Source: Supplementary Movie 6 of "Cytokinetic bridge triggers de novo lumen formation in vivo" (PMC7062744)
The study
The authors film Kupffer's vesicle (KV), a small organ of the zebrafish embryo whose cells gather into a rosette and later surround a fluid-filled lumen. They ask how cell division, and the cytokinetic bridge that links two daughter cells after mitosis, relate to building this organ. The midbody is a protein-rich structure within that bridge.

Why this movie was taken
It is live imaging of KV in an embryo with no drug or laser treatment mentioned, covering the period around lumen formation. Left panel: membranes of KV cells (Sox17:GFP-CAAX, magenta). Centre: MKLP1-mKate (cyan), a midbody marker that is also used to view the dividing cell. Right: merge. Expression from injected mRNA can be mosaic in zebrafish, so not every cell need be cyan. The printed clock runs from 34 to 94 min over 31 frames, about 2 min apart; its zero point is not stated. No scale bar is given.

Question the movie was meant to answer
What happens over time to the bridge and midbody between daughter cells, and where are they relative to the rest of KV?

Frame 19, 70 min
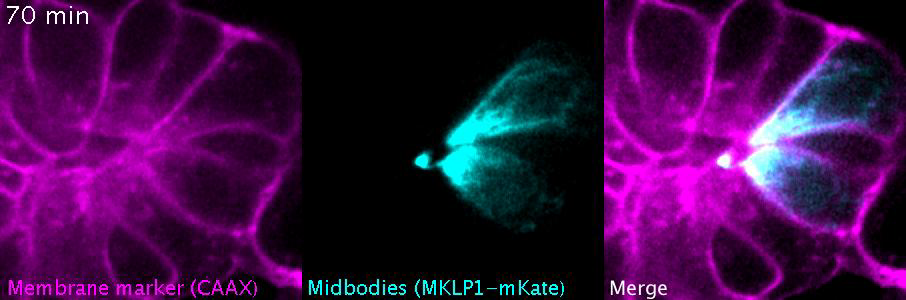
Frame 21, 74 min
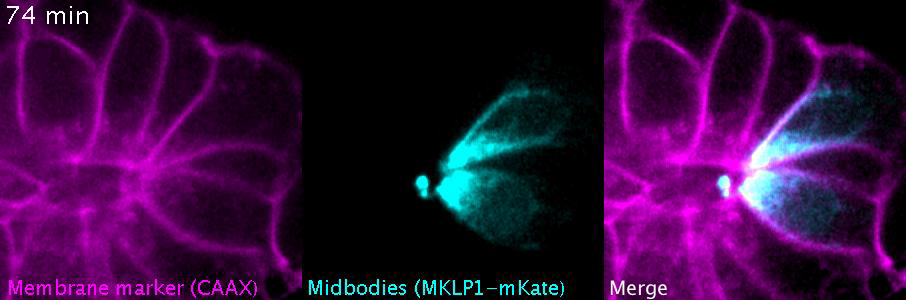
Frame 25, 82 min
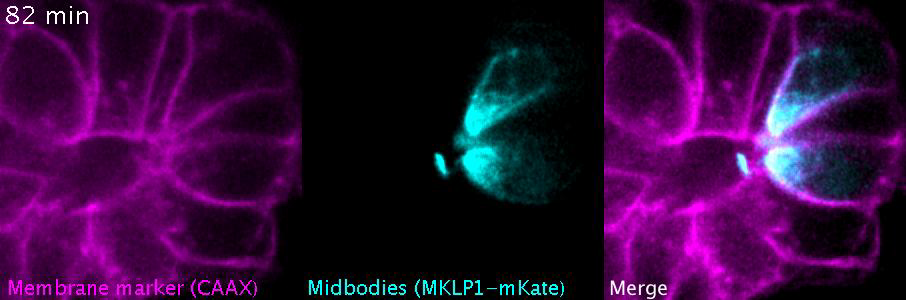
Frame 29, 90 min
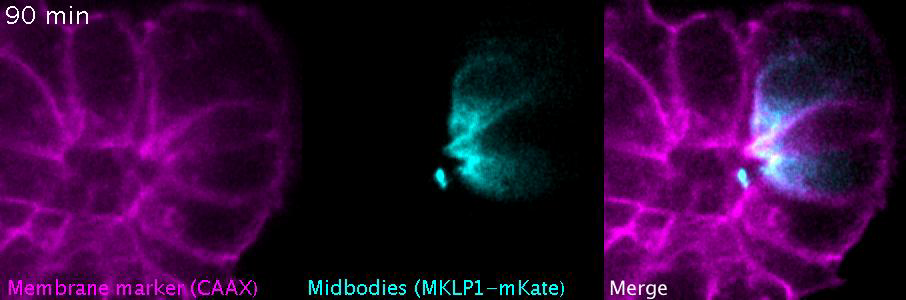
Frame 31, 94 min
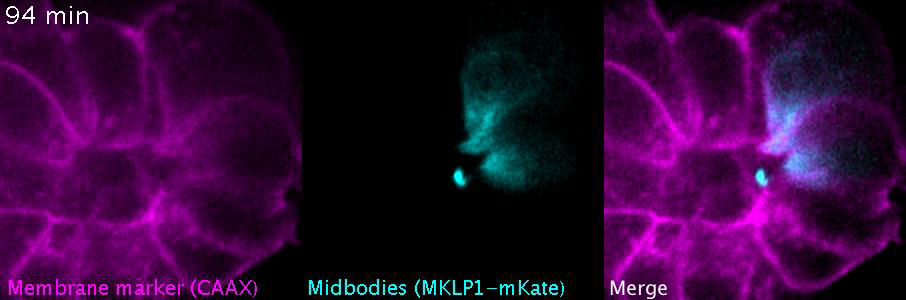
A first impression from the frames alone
Midbody ends at the lumen margin, still apparently tethered rather than released or engulfed. Seen: the compact body stays at the membrane-rich apical centre, separates from both MKLP1 pools as the cavity opens (mainly 78-82 min), and has dark space on both sides at 92-94 min. A weak strand toward the inner sister is detectable as late as 92 min. Inference: the bridge leaves its midbody on the luminal face, so it may mark or help organise the site of opening, or merely be swept there by fluid. An apparent link an hour after bridge formation would make final separation later than lumen opening.

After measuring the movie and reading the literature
Division remnant stays beside one daughter at cavity edge
In the one cell pair that could be followed, the remnant of the bridge between two daughter cells ends up at the edge of the opening cavity and stays within about two micrometres of one daughter for 20 minutes, but whether it is still physically attached cannot be told from this movie.

The cells of this organ gather around a point that opens into a fluid cavity. Two daughters stay joined for a time by a bridge whose core is the midbody. The question was where that core ends up and whether it stays attached. There is one cell pair in one embryo. Proof of attachment would need depth-resolved membrane data, dye exchange and another pair, none of which is available.

The position is seen. A plain stalk joins the midbody to the inner sister at 64-70 min, and at 72 min the midbody stands alone. From 72 to 94 min it stays 10-26 pixels, up to about 2 micrometres, from that sister (scale approximate). By 90-94 min there is dark space on both sides. It was not seen entering a cell.

The tether is not established. The link falls from 76 to 37 grey levels at 70-72 min and is only 10-26 from 80 min, beside a saturated body. In the main movie this residue exceeds equally distant control points in 9 of 9 frames from 78 to 94 min, though picking the maximum favours that result. It is stronger toward the inner sister in 10 of 11 frames; 84 min is reversed and 90 min nearly equal. The check in Movie 5, which shows the same cells in another rendering, went against it: the excess does not leave from the tail, and it favours the outer side at 74, 76, 78 and 92 min. Masking and thresholding in the movie software could hide or distort a faint strand. The body moves little relative to the sister, median 3 pixels per two minutes, so something probably holds it: an arm, a stub on the wall, adhesion or confinement. That is inference.

Two points in the first reading should change. The outer sister's arm was already lost around 50 min, with faint residue later, and one cut separates the sisters. A late strand would therefore delay release of the remnant, not separation of the daughters. And the authors mark lumen from 38 min, so 78-82 min is expansion. Whether the midbody organises the opening is untested here.

The source paper shows this very cell with cuts at 38 and 80 min and the midbody deposited into the lumen, and reports midbodies in fixed new lumens still connected to the apical membrane. MDCK remnants held by the uncut arm are known. What remains is the remnant's 20 min stay beside one sister, in one pair. I put an uncut arm at about one in four.

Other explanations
1. Both arms cut by 72-80 min, remnant lodged in the corner or stuck to the wall (the authors say second cleavage by 80 min). For: abrupt stalk loss (76 to 37 at 70-72 min), Movie 5 side test. Against: weak excess on the inner side in the main movie. 0.5, now at least as good as an uncut arm.
2. Haze, optical blur or compression accounts for the late gap signal. For: Movie 5 excess lies near the shortest gap and not at the tail; saturation. Against: equal-distance controls near zero in the main movie. 0.35. This concerns the strand and can hold together with rival 1.
3. The tail touches the lumen wall of an unlabelled neighbour. For: tail end meets a magenta line at 80-92 min; in Movie 5 the tail points to the wall. Against: main-movie tail turns toward the sister at 92-94 min. 0.3; overlaps with rival 1.
4. Body above or below the lumen, or inside a thin unlabelled cell. For: no z data. Against: dark surround late, paper's Supplementary Fig. 2f-g. 0.1.
5. Separation produced only by bleaching. Against: gap appears while apices are saturated. Under 0.05.

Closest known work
PMC7062744 (opened; source) is nearest: luminal position, both cuts in this cell, and attached midbodies in fixed lumens. New beyond it: only the 20 min stay beside the inner sister in this one pair, plus an unproven weak strand.
PMC7873843 (opened at passages): review of MDCK cells; usually one arm is cut and a membranous stalk from the other, controlled by CHMP4C, keeps the remnant on the apical surface. Same kind of event; differs in cultured cells and electron microscopy.
PMC12148018 (opened at passages): KV bridges point to the rosette centre; no remnant fate in the passages read.
PMC10212091 (opened by keyword): hits only in references.
PMC4551859 (opening of abstract only): midbodies released into ventricular fluid in mouse embryos.
PMC4976216 (opening of abstract only): midbody and apical initiation site.

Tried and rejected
Threshold component counts: uninformative. First bottleneck-path blur estimate: some paths ran along the cell border; replaced by the equal-distance control. Cell-blur maxima at 88-94 min in a check are contaminated by cell edges. Movie 5 rejected as a repeat (same cells). My earlier use of its 11 of 11 gap excess as support is withdrawn, because a check shows the excess does not start at the tail or favour the inner sister consistently. Image-matching scale varied 0.62-0.78, so micrometre values are approximate. Whole-tissue shift does not discriminate.

